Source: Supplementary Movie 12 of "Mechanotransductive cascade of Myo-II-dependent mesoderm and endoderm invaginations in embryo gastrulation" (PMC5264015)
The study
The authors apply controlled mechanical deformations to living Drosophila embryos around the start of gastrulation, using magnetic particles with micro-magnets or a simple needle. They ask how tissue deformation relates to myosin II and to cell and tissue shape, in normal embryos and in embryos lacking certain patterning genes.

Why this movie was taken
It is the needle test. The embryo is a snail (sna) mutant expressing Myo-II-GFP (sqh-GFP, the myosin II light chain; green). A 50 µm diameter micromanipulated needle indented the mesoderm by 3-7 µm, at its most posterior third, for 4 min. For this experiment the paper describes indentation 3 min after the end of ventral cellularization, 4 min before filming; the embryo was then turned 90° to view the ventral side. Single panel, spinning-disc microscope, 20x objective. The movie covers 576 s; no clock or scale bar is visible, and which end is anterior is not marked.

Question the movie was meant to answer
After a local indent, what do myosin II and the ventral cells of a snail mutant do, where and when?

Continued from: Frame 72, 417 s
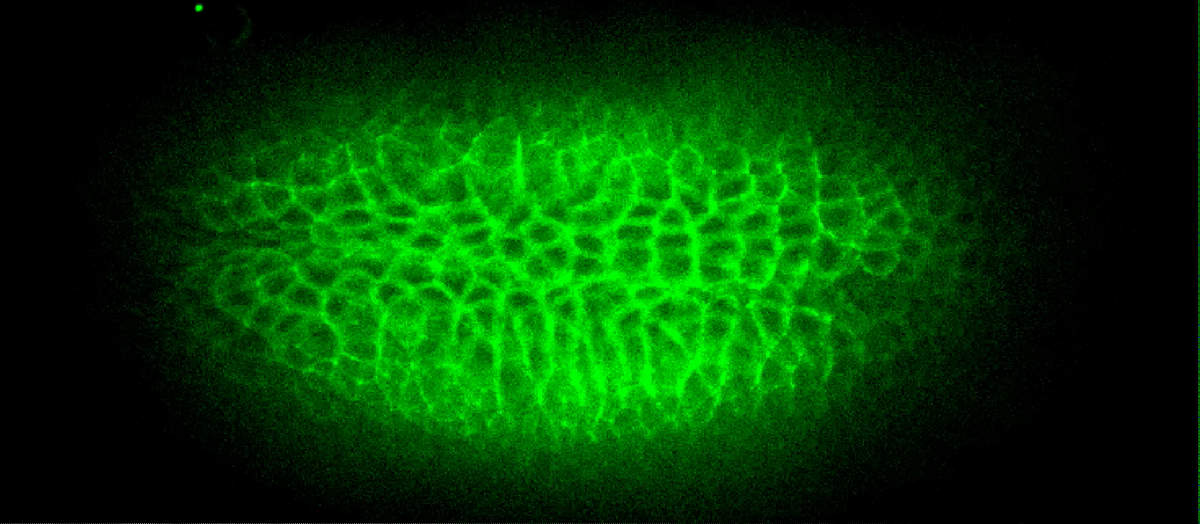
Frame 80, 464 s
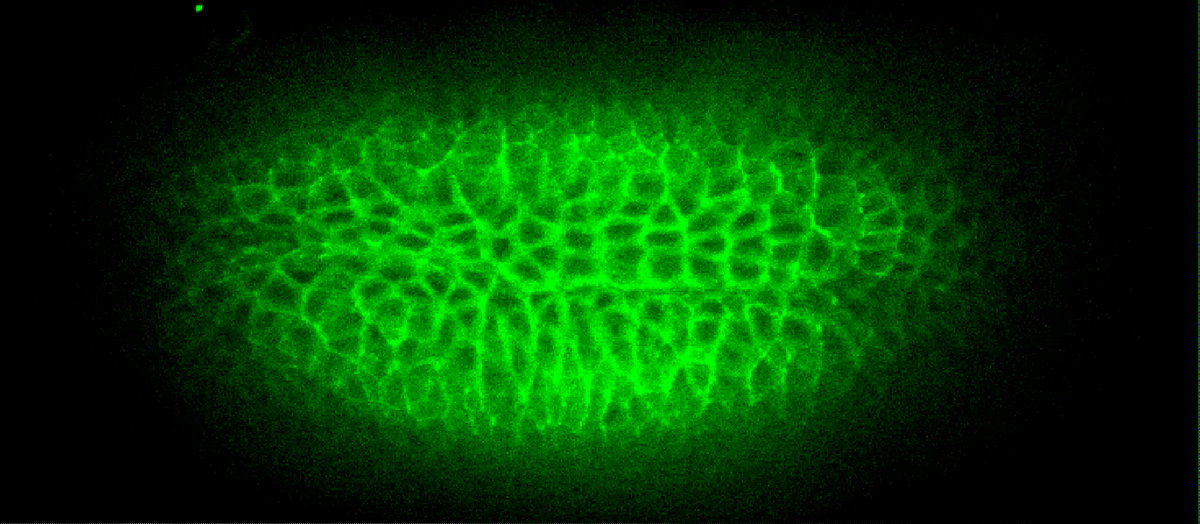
The crease along the groove straightens without closing. The ragged groove line straightens from about 435 s and by 464 s is a smooth, bright seam several cells long, with a thin dark slit along part of it. Apices with dark centres still border it on both sides. The flanks are not being pulled together, however: their separation is steady at mid-embryo and slowly increasing farther along the groove. Tension along a shared myosin line, or axial stretching of the crease, could therefore straighten the seam better than two edges pressing together.

On the streaked side, small midline apices flatten, and the dark gap toward that pole fills with axial streaks. The midline strip there does not brighten relative to its flanks, so renewed contraction is not established, and changing depth could produce the streaks.

In both the flank with cross-axis lines and the flank opposite, beside the notch, a few large rounded cells with hazy rather than dark centres now stand out. They may be rounding before division or tilted so that their sides are seen; no cytokinetic ring is visible.

Axial sliding continues everywhere, faster on the streaked side and slower at the groove end.

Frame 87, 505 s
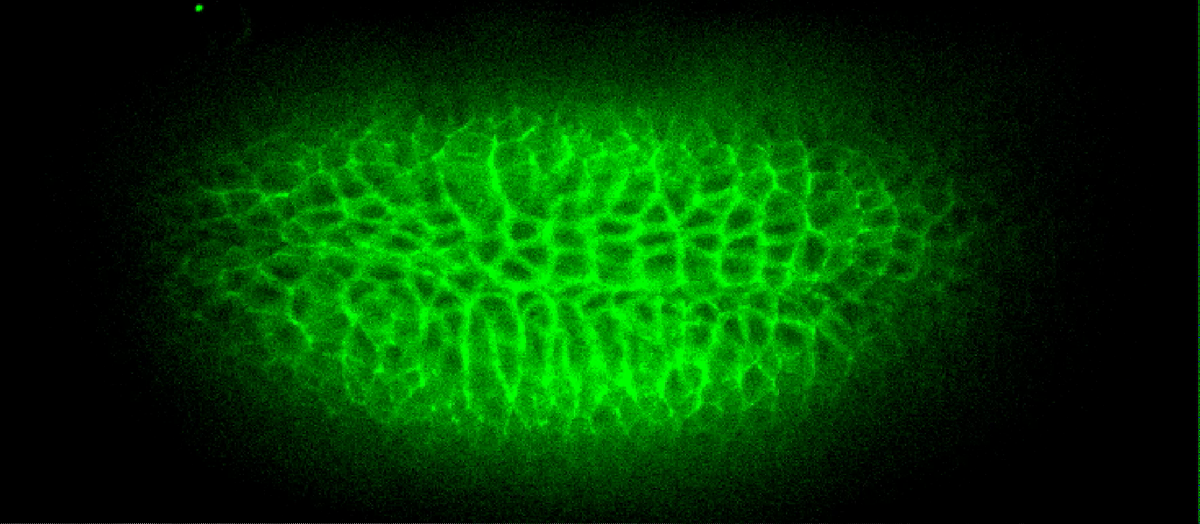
The crease is beginning to relax on the groove side rather than drawing more flank in. Flank cells on both sides of the groove move slightly away from the midline, and farther along it the gap between them is widening. From about 482 s, cells of the flank with cross-axis junctions show as broad, finger-like profiles with arched, myosin-lined ends near mid-embryo. Because this flank is not advancing, its cell sides are probably tilting into view at the fold edge. The seam continues obliquely beneath the small rounded cells, which keep dark centres, so medial contraction is not being renewed there.

On the opposite flank, one cross-axis junction lengthens until it nearly reaches the midline cells. It may be under tension, though planar-polarised myosin or tilting could contribute.

Along the groove, the thin slit fades and the seam becomes hazier and more uneven. Sharpness also depends on focus, but the accompanying widening suggests that the crease is becoming shallower. Streaks persist on the other side without condensing. Axial sliding slows to about half its peak rate, and there is still no full-length furrow.

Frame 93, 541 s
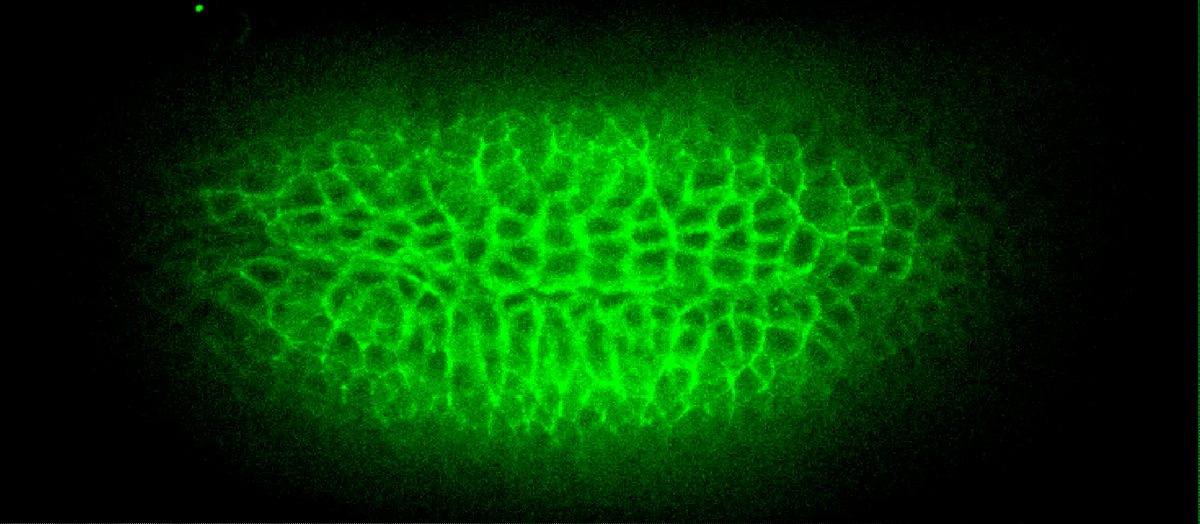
The crease continues to open along the groove while the streaked end keeps its narrow midline. Along the groove, the seam becomes straighter and more distinct again, yet the cells on its two sides move farther apart. A sharper seam is therefore not a tighter one; it probably reflects tension along the line or the crease returning toward the focal plane. Small, flattened apices now lie between the seam and the finger-like flank profiles, as expected if tilted cells at the fold edge are turning back toward the surface.

Toward the streaked side, small midline apices still open at about 529 s flatten by 541 s into curved, closely packed myosin lines that wrap around the rounded edge of the neighbouring flank. The flank separation there hardly changes, so these cells are probably being stretched or tilted rather than filling with medial myosin, although a depth change could also merge their outlines.

The opposite flank's oblique junction near mid-embryo becomes longer and more continuous, consistent with tension or tilt. Axial sliding picks up again, greatest on the streaked side and about half as fast at the groove end, so the slowdown at 505 s was not the end of extension. Neighbouring centres stay dark, and the crease remains partial.

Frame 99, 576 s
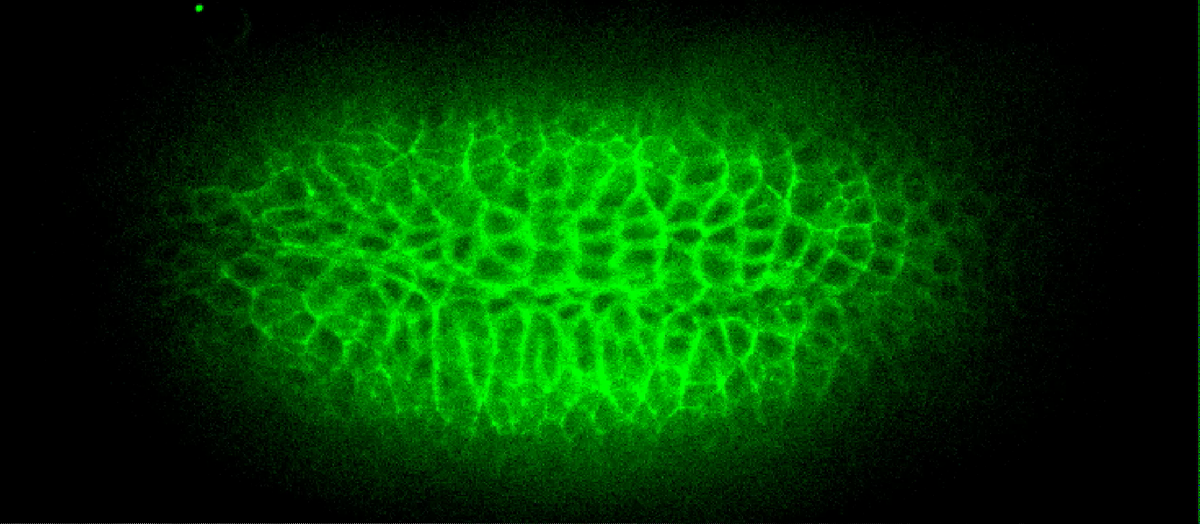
The mesoderm's crease is partly unfolding along the groove. A row of small open apices emerges between the seam and the finger-like flank profiles, and the flanks on either side are now about 35% farther apart than at their closest. Cells that had tipped into the crease, or constricted at its edge, are probably returning to the surface and widening, though a small depth change could also help reveal them. Their centres are dark, so medial myosin is not holding them closed.

On the streaked side, axial myosin streaks gather into an oblique band that, by about 564-576 s, runs toward the groove seam. The midline there remains narrow, so narrowing and unfolding coexist in different parts of one strip. Axial sliding continues, largest on the streaked side; at mid-embryo, tissue is about 1.7 times as long as at 0 s, consistent with germband extension.

The movie ends with a partial crease, without uniform medial myosin or a complete furrow. An early local focus followed by convergence along the midline fits strain-triggered contraction that was not stabilised, but without the pre-indent state or an unindented mutant here, this movie alone cannot prove the needle caused it.

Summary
In the ventral epithelium, myosin II pulls on junctions that link cells into one sheet, so contraction in one place can deform its neighbours. Without Snail, early medial myosin pulses are known to be lost; Twist and Fog signalling remain. At 0 s, after indentation, a diffuse myosin-rich patch lay near mid-embryo, with elongated cells pointing toward it. From the first frames both flanks converged on the midline beside it, and the whole sheet slid along the axis. The patch brightened to about 20% above its flanks by 129-153 s, as a groove formed on one side of it, then thinned to a midline seam by 264 s. By then the flanks near it had closed to about 40% of their starting separation while the tissue had lengthened about 1.4-fold, so visible surface was lost, probably by constriction or sinking. Narrowing then stopped at mid-embryo but continued slowly on the streaked side. The seam was carried about ten cell diameters by 576 s and became less prominent. Along the groove the flanks moved apart again, by about 35% at the end, and small open apices reappeared. Most cells kept dark centres, and no full-length furrow formed.

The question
Partly answered. A local myosin-rich focus was present at 0 s; it strengthened to about 153 s, drew in a strip of midline cells, and was accompanied by convergence of both flanks and a partial groove. The response weakened after about 264-306 s and partly reversed along the groove late on. This fits strain-triggered contraction that was not stabilised. Myosin did not become uniformly medial. Sinking or tilting cells could produce much of the diffuse signal, so true medial accumulation is not established here. In the paper's Rok-GFP movies of snail RNAi embryos, midline Rok clusters appear in the stimulated embryo but not in the untouched one. In its untouched snail movie with Spider and myosin, apices stay open with no midline seam. Both comparisons support an effect of stimulation, but their stages are not matched to this movie. The focus lay near mid-embryo, not clearly in the posterior third; the needle site is unmarked, and the 4 min before filming are unseen. Cause and spread from the needle site are therefore not proved.

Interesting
First, the fold is partly reversible, but not where it first seems. Open apices that occupy mid-embryo by 376-417 s arrived from a flank and had never been part of the focus. True reopening is along the groove, where the flanks separate after about 340 s. In normal embryos, blocking actomyosin before a transitional stage lets the mesoderm relax [PMC8896829]; this crease may never have reached that stage. Confidence in the widening is high, in unfolding moderate, because depth was not imaged. Track cells in 3D with membrane and myosin markers, and vary Fog-Rho signalling.

Second, both flanks converge early, yet only one shows long cross-axis profiles. From about 188 s that flank moves faster. Off-centre indentation, unequal stiffness or embryo tilt could explain the difference. I am confident of the appearance, but not its cause. Indent at known lateral offsets, image multiple views and compare recoil after laser cuts.

Third, axial sliding runs from the first frames, peaks at 153-188 s and is graded toward the streaked end, without a complete furrow. A posterior pull from endoderm invagination is known to stretch the extending germband this way [PMC4636290]; it could also thin the focus into a seam. Confidence in sliding is high, in germband extension moderate. Mark the poles, compare stage-matched unindented snail mutants, and repeat in embryos lacking anterior-posterior patterning or posterior midgut invagination.

